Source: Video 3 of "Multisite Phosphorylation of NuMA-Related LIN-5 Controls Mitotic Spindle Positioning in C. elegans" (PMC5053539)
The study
The authors change individual phosphorylated residues of LIN-5, a NuMA-related protein that acts with GPR-1/2, Gα and dynein at the cell cortex, and test what each change does to spindle positioning and to pulling forces on microtubules in early embryos.

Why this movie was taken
It is a representative spindle-severing experiment in a one-cell embryo. The endogenous lin-5 gene carries S397A, so serine 397, in the coiled-coil region, is replaced by alanine and cannot be phosphorylated. GFP::β-tubulin (grey) marks microtubules and shows the spindle and its two poles. A UV laser is used to cut the spindle midzone at anaphase onset; pole velocities are then measured as a readout of cortical pulling forces. Single panel, spinning disk confocal, 100x objective, 25°C, anterior to the left. Frames are 0.5 s apart, 107 frames (about 53 s). No clock or scale bar; the exact frame of the cut is not stated.

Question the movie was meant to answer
How do the anterior and posterior spindle poles behave around the midzone cut in an embryo with this LIN-5 mutation?

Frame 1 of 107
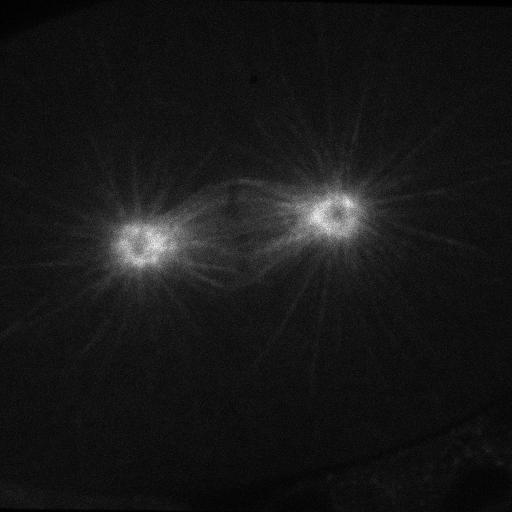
The one-cell embryo is holding a bipolar mitotic spindle under tension. Each centrosome nucleates two sets of microtubules: those running inward to the chromosomes and midzone, and astral ones reaching toward the cortex. From other work, LIN-5 at the cortex, anchored through Gα and GPR-1/2, recruits dynein, which holds shrinking astral microtubule ends and pulls the poles outward. Pulling is normally stronger at the posterior, which shifts the spindle and makes the division unequal. The intact spindle links the poles and masks the separate forces, so cutting the midzone should free each pole to move at a speed reflecting its net cortical pull, against cytoplasmic drag. Here that tests whether losing phosphorylation at serine 397 alters the pull.

The spindle is still whole, with GFP::β-tubulin fibres bowing continuously between the poles. A narrow tubulin-poor band crosses its middle, probably the unlabelled chromosomes still aligned at metaphase or just at anaphase onset, since no widening gap separates two sets. Both centrosomes appear as tubulin-rich rings around a dim core, where the centrioles presumably sit. Both asters extend long microtubules, so the mutant has built the tracks for pulling; one still frame cannot show how much force they carry. The axis is slightly oblique, with the anterior pole to the left.

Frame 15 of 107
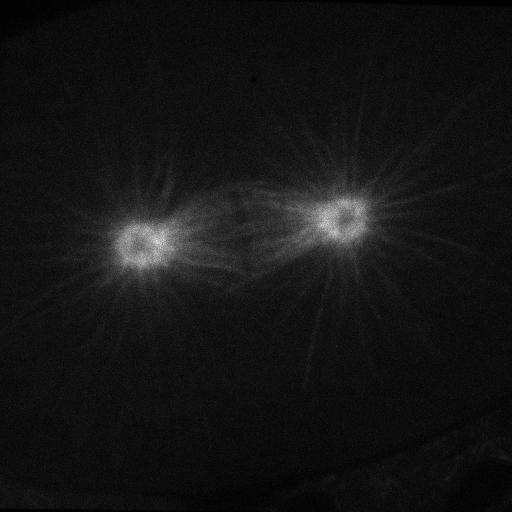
The spindle is still mechanically intact and is creeping toward the posterior, as expected if net cortical pull on the posterior pole exceeds that on the anterior one before the cut. Over about 7 s the posterior centrosome drifts gradually outward and slightly sideways, while the anterior centrosome wavers and ends almost where it began. The spindle therefore lengthens by only a few percent, and its axis turns slightly closer to the embryo's long axis.

The tubulin-poor band shifts a little posteriorly with the spindle but stays single, so the chromosomes probably have not separated. Fibres still span the poles on both sides of it, and neither pole recoils; no cut is evident yet. This slow drift suggests that S397A LIN-5 still supports some posterior-biased pulling, although the linked poles hide its strength. The astral fibres change from moment to moment, consistent with the microtubule turnover that lets asters keep probing the cortex.

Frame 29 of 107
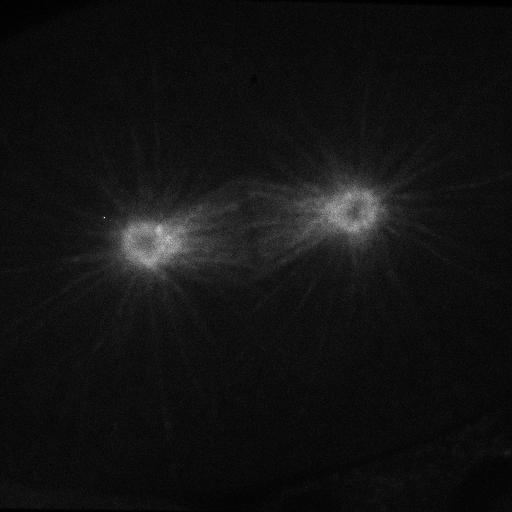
The whole spindle is now shifting toward the posterior as one unit, as expected when the poles are still joined and the posterior cortex wins a tug-of-war. Over these 7 s the posterior centrosome first slips sideways and then moves outward. The anterior centrosome, which had held its place, now follows it posteriorly by about half as much. An anterior pole moving away from its own cortex is probably being towed through the spindle, so S397A embryos still seem to generate a net posterior pull.

Pole separation grows only about 3%, and the sideways slip tilts the axis back, undoing the slight earlier turn. That slip could be an early transverse imbalance in pulling, but there is no repeated rocking.

Spindle fibres still bow across the middle, and the tubulin-poor band stays single, as narrow as before and just as distinct from its flanks. The chromosomes have probably not separated, and no cut or recoil is visible. The slightly dimmer asters may reflect bleaching or focus rather than microtubule loss.

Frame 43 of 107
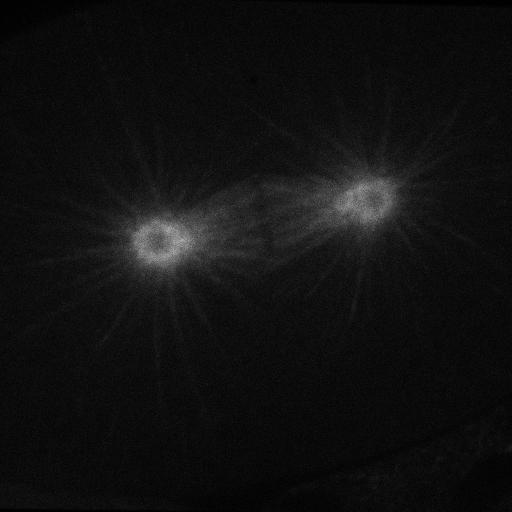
The spindle keeps moving toward the posterior, with more of the motion now shared by both poles, which supports the idea that the anterior pole is being towed through intact fibres. Both centrosomes move slowly for about the first 3 s, then pick up speed together. Over the whole interval the anterior one travels roughly 70% as far posteriorly as its partner, against about half before, and the poles separate by about 3%. Net posterior pull therefore persists with S397A LIN-5, while the linked spindle still yields a little; the size of the pull on each pole remains hidden.

The posterior centrosome also slips further sideways while the anterior one stays on its line, so the axis tilts by about 2° more. Pulling on the posterior aster is probably unequal across the embryo, but without a return swing this is not yet rocking.

The tubulin-poor band stays narrow and single and moves with the spindle, so the chromosomes have probably still not separated. Fibres bow past it without a break, and there is no sign of a cut or recoil. The posterior centrosome's ring blurs and looks more oval, possibly from a focus change.

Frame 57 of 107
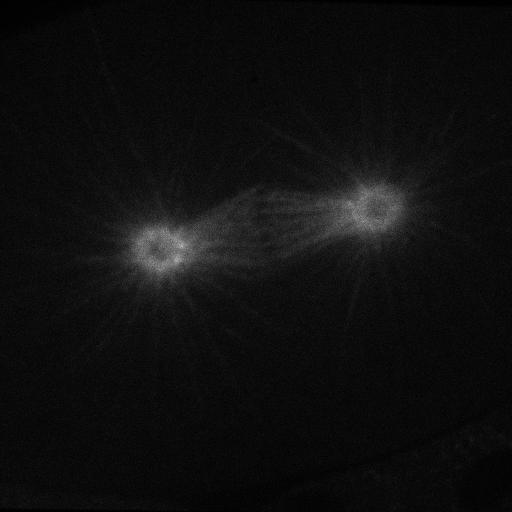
The posterior aster now swings back across the embryo, the return movement missing until now, so the spindle may be starting to rock. Over the first 4 to 5 s the posterior centrosome reverses its sideways slip while the anterior one stays put, turning the axis about 3° closer to the embryo's long axis. The anterior pole then shifts in that same transverse direction, while the posterior pole stops and begins to turn back. The two poles now move oppositely across the embryo, and most of the turn is undone. Alternating cortical pull could cause this, with dynein losing grip on one side as the other side engages; the anterior shift lagging the posterior one could be its own aster being pulled, or the spindle passing the swing along. One swing does not establish an oscillation.

The posteriorward tow has nearly paused: the posterior pole gains slightly and the anterior pole less, lengthening the spindle by only about 1%. The opposing pulls along the axis may be nearer balance, but the intact link still hides each one.

Fibres remain continuous and the tubulin-poor band, though patchier where fibres cross it, has neither split nor widened. There is no cut, recoil or clear chromosome separation.

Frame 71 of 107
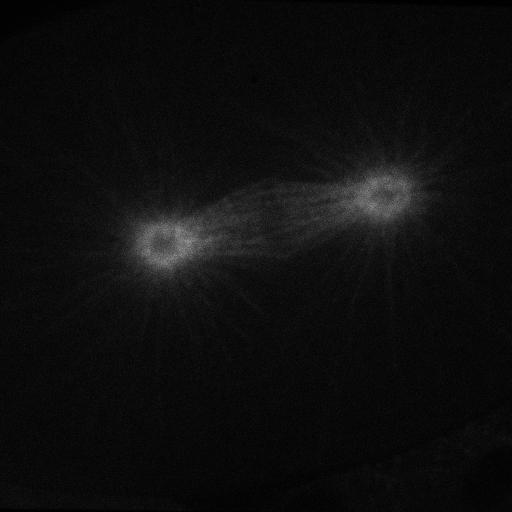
The spindle is probably entering anaphase: the tubulin-poor band, narrow and constant until now, nearly doubles in width during this interval, from about 5% to 9% of the pole-to-pole distance. The likeliest cause is sister chromatids beginning to part. No two distinct chromosome sets can be resolved without a DNA marker, and rearranging midzone fibres could contribute.

The posterior aster keeps swinging back toward the side it first slipped to, mostly in the first 4 s. For the first 2 s the anterior pole still moves the opposite way across the embryo, so the spindle pivots and its axis tilts by about 2°. The anterior pole then reverses and follows the posterior one, so the spindle translates sideways. Slip, return and second reversal, now at both poles, strengthen the case for rocking. In other work rocking begins at anaphase onset and is lost on *lin-5* RNAi (PMC5071606). Probably dynein engagement alternates between opposite sides of the cortex, which S397A LIN-5 evidently still permits.

In the last 2 to 3 s the posterior centrosome speeds up outward and the anterior one follows by roughly half as much, so the posterior tow resumes after its pause. Pole separation grows about 3%. Fibres still run between the poles, with no cut or abrupt recoil.

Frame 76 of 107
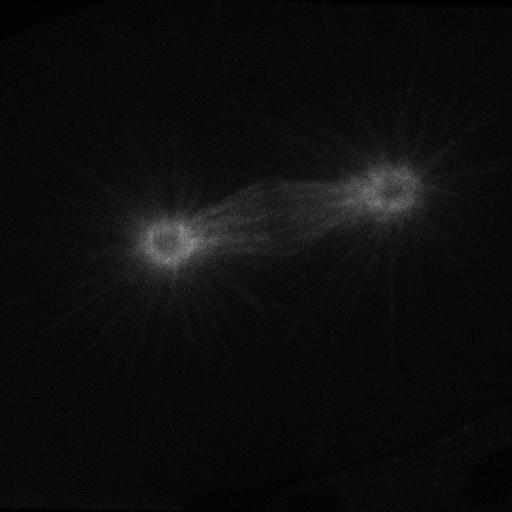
The linked spindle is still being carried toward the posterior cortex, but it is stretching as it goes rather than passing the tow on fully. Over these 2.5 s the posterior centrosome moves outward, mainly in the first 2 s, and drifts sideways, continuing its second swing. The anterior centrosome follows posteriorly by roughly half to two-thirds as much, mainly in the last 1.5 s, and pole separation grows by about 1–2%. A lag followed by partial catch-up fits a compliant spindle, though these displacements are small.

The tubulin-poor zone across the middle widens a little further, to about a tenth of the pole-to-pole distance. Together with the lengthening, this fits early anaphase, with the chromatids probably moving apart; two separate sets still cannot be made out.

The anterior pole slips sideways much less than the posterior one, so the axis tilts slightly further. This fits transverse pull acting mainly on the posterior aster.

Fibres remain continuous through the midzone, and neither pole recoils. The posterior centrosome's ring looks less regular, which could reflect uneven pulling on its pericentriolar material or simply focus.

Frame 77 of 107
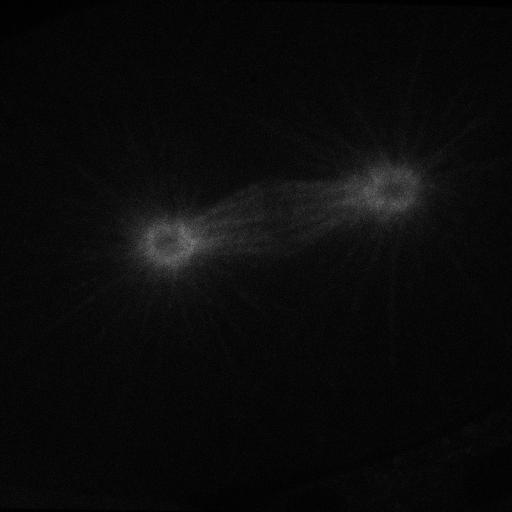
The spindle still holds both centrosomes together: over this half-second neither pole moves measurably, so the link between them is still carrying load and no recoil has begun. The fibres remain faintly traceable through the midzone, without a clear gap.

Tubulin signal drops abruptly, but it drops at both centrosomes, along the spindle and in the asters alike. A midzone cut would remove microtubules locally first, and general depolymerisation would be unlikely to dim the dense centrosome rings and the fibres together this quickly. The drop is therefore more likely a change in illumination or exposure than microtubule loss, perhaps linked to the laser procedure, though the frame cannot show that.

Even if cutting has started, enough fibres apparently remain to resist the cortical pull. The force on each pole in this S397A embryo is still masked.

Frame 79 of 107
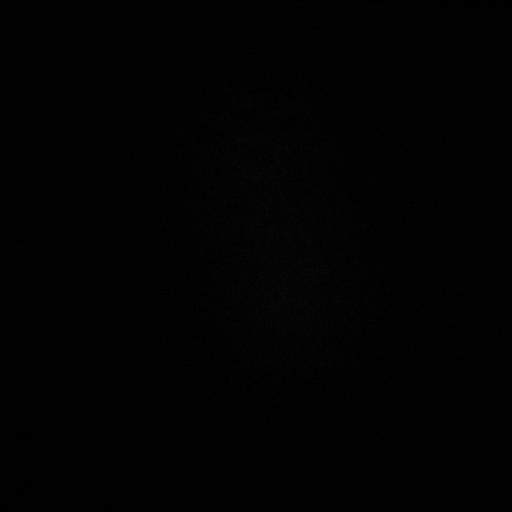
The midzone is probably being cut now, but the spindle's response cannot be seen. Over this second, GFP::β-tubulin signal disappears from both centrosomes, the spindle fibres and the asters. Microtubules and dense pericentriolar tubulin would not all vanish that fast, so this is loss of imaging light rather than depolymerisation, which supports the earlier reading of the dimming.

What remains is a very faint, diffuse glow, elongated across the spindle axis and centred near where the midzone last lay. It resembles neither aster, and would fit scattered light or fluorescence excited by the UV laser as it sweeps across the midzone fibres; this is a guess, since the fibres themselves are not resolved.

If the link is being severed, each S397A pole should start moving under its own net cortical pull, and any early recoil may be hidden here. The pole positions when imaging returns will be the first test.

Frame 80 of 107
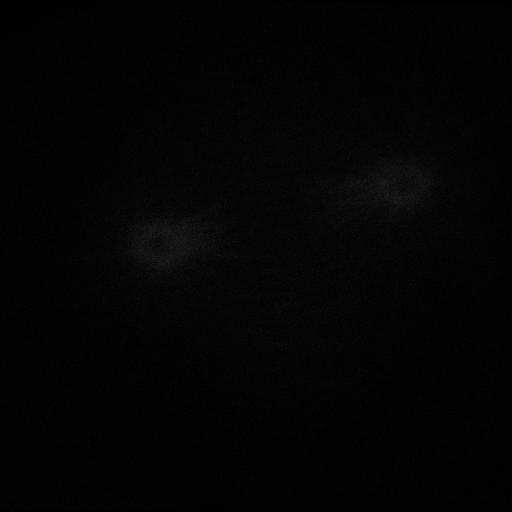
The spindle is now severed and its poles have already recoiled: compared with the last view of the intact spindle, 1.5 s earlier, pole separation has jumped by about 9%, more than it grew in any earlier 7 s. Each pole has moved toward its own end of the embryo. The anterior one has reversed its posteriorward drift, as expected once it is no longer towed and its own cortex pulls it.

Each centrosome keeps a short half-spindle of fibres, but little GFP::β-tubulin remains between them, where fibres previously ran through. The fibre-poor gap spans roughly a quarter of the pole-to-pole distance, much broader than the earlier chromosome band. The laser may also have bleached GFP there, but bleaching alone would not part the poles.

Both centrosome rings reappear with dim cores, which confirms that the blackout was lost imaging light and that the cut spared the poles. The astral microtubules are too faint to judge, but they must still reach the cortex if LIN-5–dynein pulling is moving the poles.

The exact moment of release was hidden, so this recoil gives a displacement but no peak speed. In this S397A embryo the two poles have moved by similar amounts, the posterior perhaps slightly farther.

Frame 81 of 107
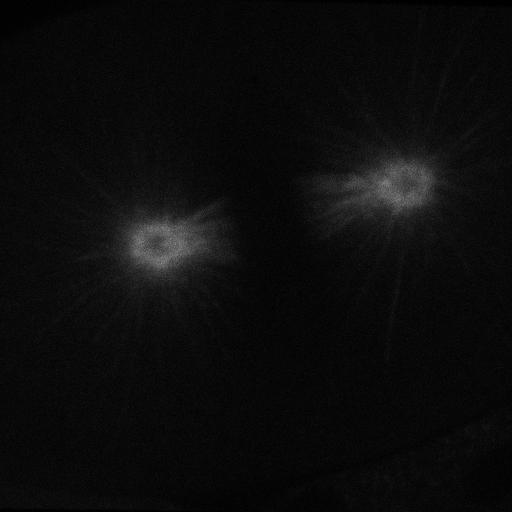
The severed spindle keeps springing apart: both centrosomes shift further from the midzone, each toward its own end of the embryo. Pole separation grows by another 2–3% in half a second, about as much as over an earlier 7 s interval. The anterior pole moves steadily away from the midzone it was towed toward, so its own cortex now pulls it. Both steps are small and similar in size, so this single interval cannot rank anterior against posterior pull in the S397A embryo.

As the imaging light recovers, the tubulin-poor gap persists, with blunt, splayed fibre ends facing each other across it. A dim stripe also crosses the cytoplasm on both sides of the spindle, where background GFP has lost about 40% of its signal. The laser therefore bleached the cut zone as well, but a bleached stripe alone would not make the poles part. The anterior half-spindle is already somewhat shorter than the posterior one, so the cut probably fell slightly nearer the anterior pole. Astral microtubules reappear around both centrosomes, including long posterior ones, so the cut left the asters with tracks on which cortical LIN-5–dynein could pull.

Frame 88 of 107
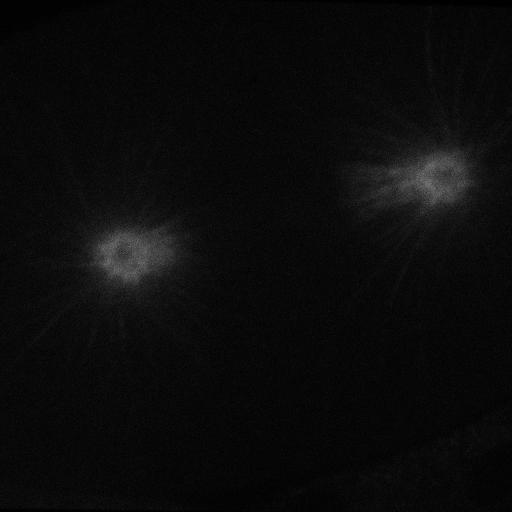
The poles are now clearly freed and pulled apart, which confirms that the midzone link is broken and not just bleached. Pole separation rises by about 30% in 3.5 s, against only about 2–3% over 7 s in the intact spindle. Both centrosomes move fairly steadily outward without an obvious stall, so cortical force keeps acting as the poles travel.

The posterior pole covers only about 10% more distance than the anterior one. Posterior pull may be slightly stronger, but in this S397A embryo both ends pull hard. Wild-type posterior poles usually move clearly faster in other work; one embryo with its first recoil hidden cannot show a changed ratio.

Both poles retreat along the existing axis, with little transverse swing, so axial pull now dominates the earlier rocking. The gap more than doubles and nothing bridges it. The anterior half-spindle shortens while the posterior one keeps its length; probably its cut microtubule ends are shrinking, although focus could contribute.

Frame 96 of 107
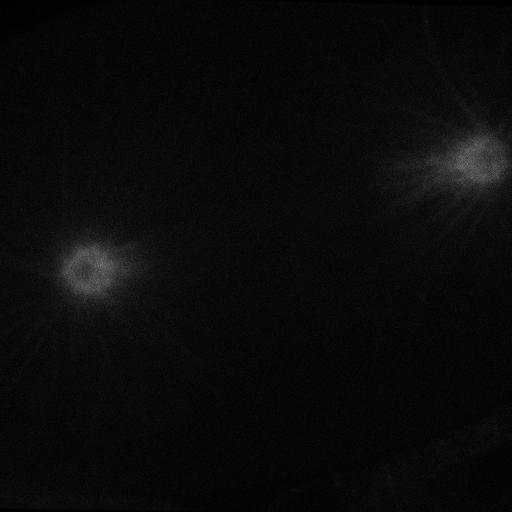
The severed poles are still being pulled apart, so the recoil is sustained rather than a brief elastic release. Pole separation grows by about 24% in 4 s, nearly the same absolute rate as before. The anterior pole retreats steadily; the posterior one may slow slightly in the last second, perhaps as force generators or room run short nearer its cortex, which is not visible. The posterior pole travels only about 5–10% farther, so both ends of this S397A embryo still pull strongly, with at most a mild posterior bias. As LIN-5 is needed for these forces in other work, the mutant protein appears functional.

Each pole also drifts sideways, in opposite directions, tilting the axis by about 2° without a swing back.

The anterior half-spindle shrinks to a short tuft, leaving a rounder centrosome ring. Fibres on the posterior side, which had kept their length, now fade and splay. Cut microtubules are probably disassembling, although bleaching or focus could contribute. Faint astral fibres persist as possible tracks for pulling.

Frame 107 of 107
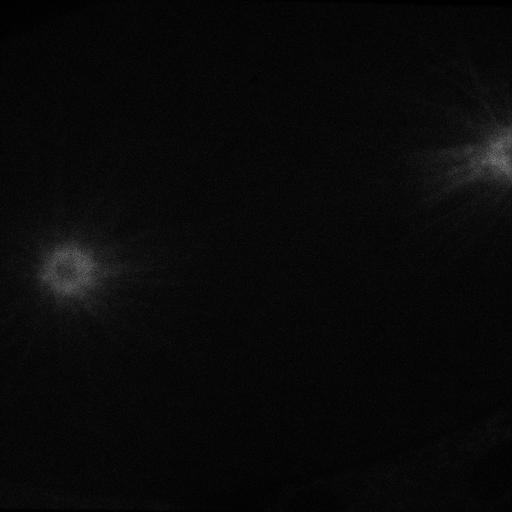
The freed poles are now slowing as they near the ends of their travel, so the outward pull is no longer giving the steady separation seen earlier. Pole separation grows only about 10–13% in 5.5 s, less than half the previous rate. The anterior pole drops to about half its earlier speed at once and then slows a little more, covering just over half its distance in the first 2.5 s. The posterior pole also slows, but its centrosome is partly leaving the field, so its final distance is less certain. Probably each aster is approaching a balance of cortical pulls, with nearby cortex limiting further travel or microtubules resisting it; fading dynein activity is another possibility.

Nothing bridges the midzone, though thin fibres persist on the inner side of both centrosomes. A few on the anterior side now extend farther inward than the earlier tuft, which could mean some regrowth or a focus change.

In this S397A embryo, then, both cortices pull hard after severing, with at most a mild posterior bias. Whether that differs from wild type needs measured peak velocities across many embryos, since the moment of release was hidden here.

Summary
In the one-cell embryo, cortical LIN-5, Gα, GPR-1/2 and dynein are known to pull astral microtubules and so move the spindle poles; losing LIN-5 abolishes most of this force (PMC6214656). The intact spindle joins the poles, so only the difference between the two pulls shows. From 0 to 38 s in this S397A embryo, the linked spindle drifted posteriorly. The posterior centrosome moved roughly twice as far as the anterior one, which was probably towed, and pole separation grew about 15%. The posterior aster slipped sideways, returned and reversed again, and the anterior aster made its own swing a few seconds later, a likely start of rocking. From about 30 s the tubulin-poor chromosome band widened, probably anaphase onset.

Imaging light was lost around 39 s, during the cut. By 39.5 s two half-spindles faced a gap and separation had already jumped about 9%. It rose a further 30% or so between 40 and 43.5 s and 24% by 47.5 s, so pulling was sustained. It slowed to 53 s, perhaps as the asters approached the cortex or a force balance. By the end, pole separation was about double its pre-cut value.

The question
Before the cut, both poles drift slowly toward the posterior (frames 1–77). Afterward, each quickly moves toward its own end of the embryo (frames 80–96), with the posterior pole travelling only about 5–15% farther. The displacement across the blackout (frames 77–81) shows a similarly small difference, but no peak speed. S397A LIN-5 thus permits strong pulling at both ends, with a mild posterior bias. Wild-type anterior poles have lower peak velocities than posterior ones (PMC2686839). In the study's control embryo and its S397E embryo, the posterior pole travelled about 1.4–1.5 times as far as the anterior one after the cut, so this S397A embryo looks less biased. That is one embryo per genotype; whether the mutation changes either pull needs calibrated peak velocities from many.

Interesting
1. The freed poles move roughly ten times faster than the intact spindle drifted. The spindle's slow posterior shift could therefore come from a small excess between two large opposing pulls, which fits the mild bias after cutting. Moderate confidence; measure drift and recoil in the same embryos, including after partial *gpr-1/2* RNAi.

2. The tubulin-poor band stays narrow until about 30 s, then roughly doubles in width to a tenth of the spindle length by the cut (frames 57, 71, 77), while the spindle narrows by about a quarter over the whole pre-cut period. Chromatid separation is the likeliest cause of the widening; cortical stretching or focus could contribute. Widening is fairly certain, its cause moderate. Label histone and repeat with cortical pulling reduced.

3. The anterior half-spindle is shorter from the start and shrinks soon after the cut, while posterior fibres persist longer. The cut probably fell slightly nearer the anterior pole; microtubule stability may also differ between poles, or the anterior fibres may be out of focus. Low confidence; take z-stacks, vary the cut position and track EB protein to follow regrowth.

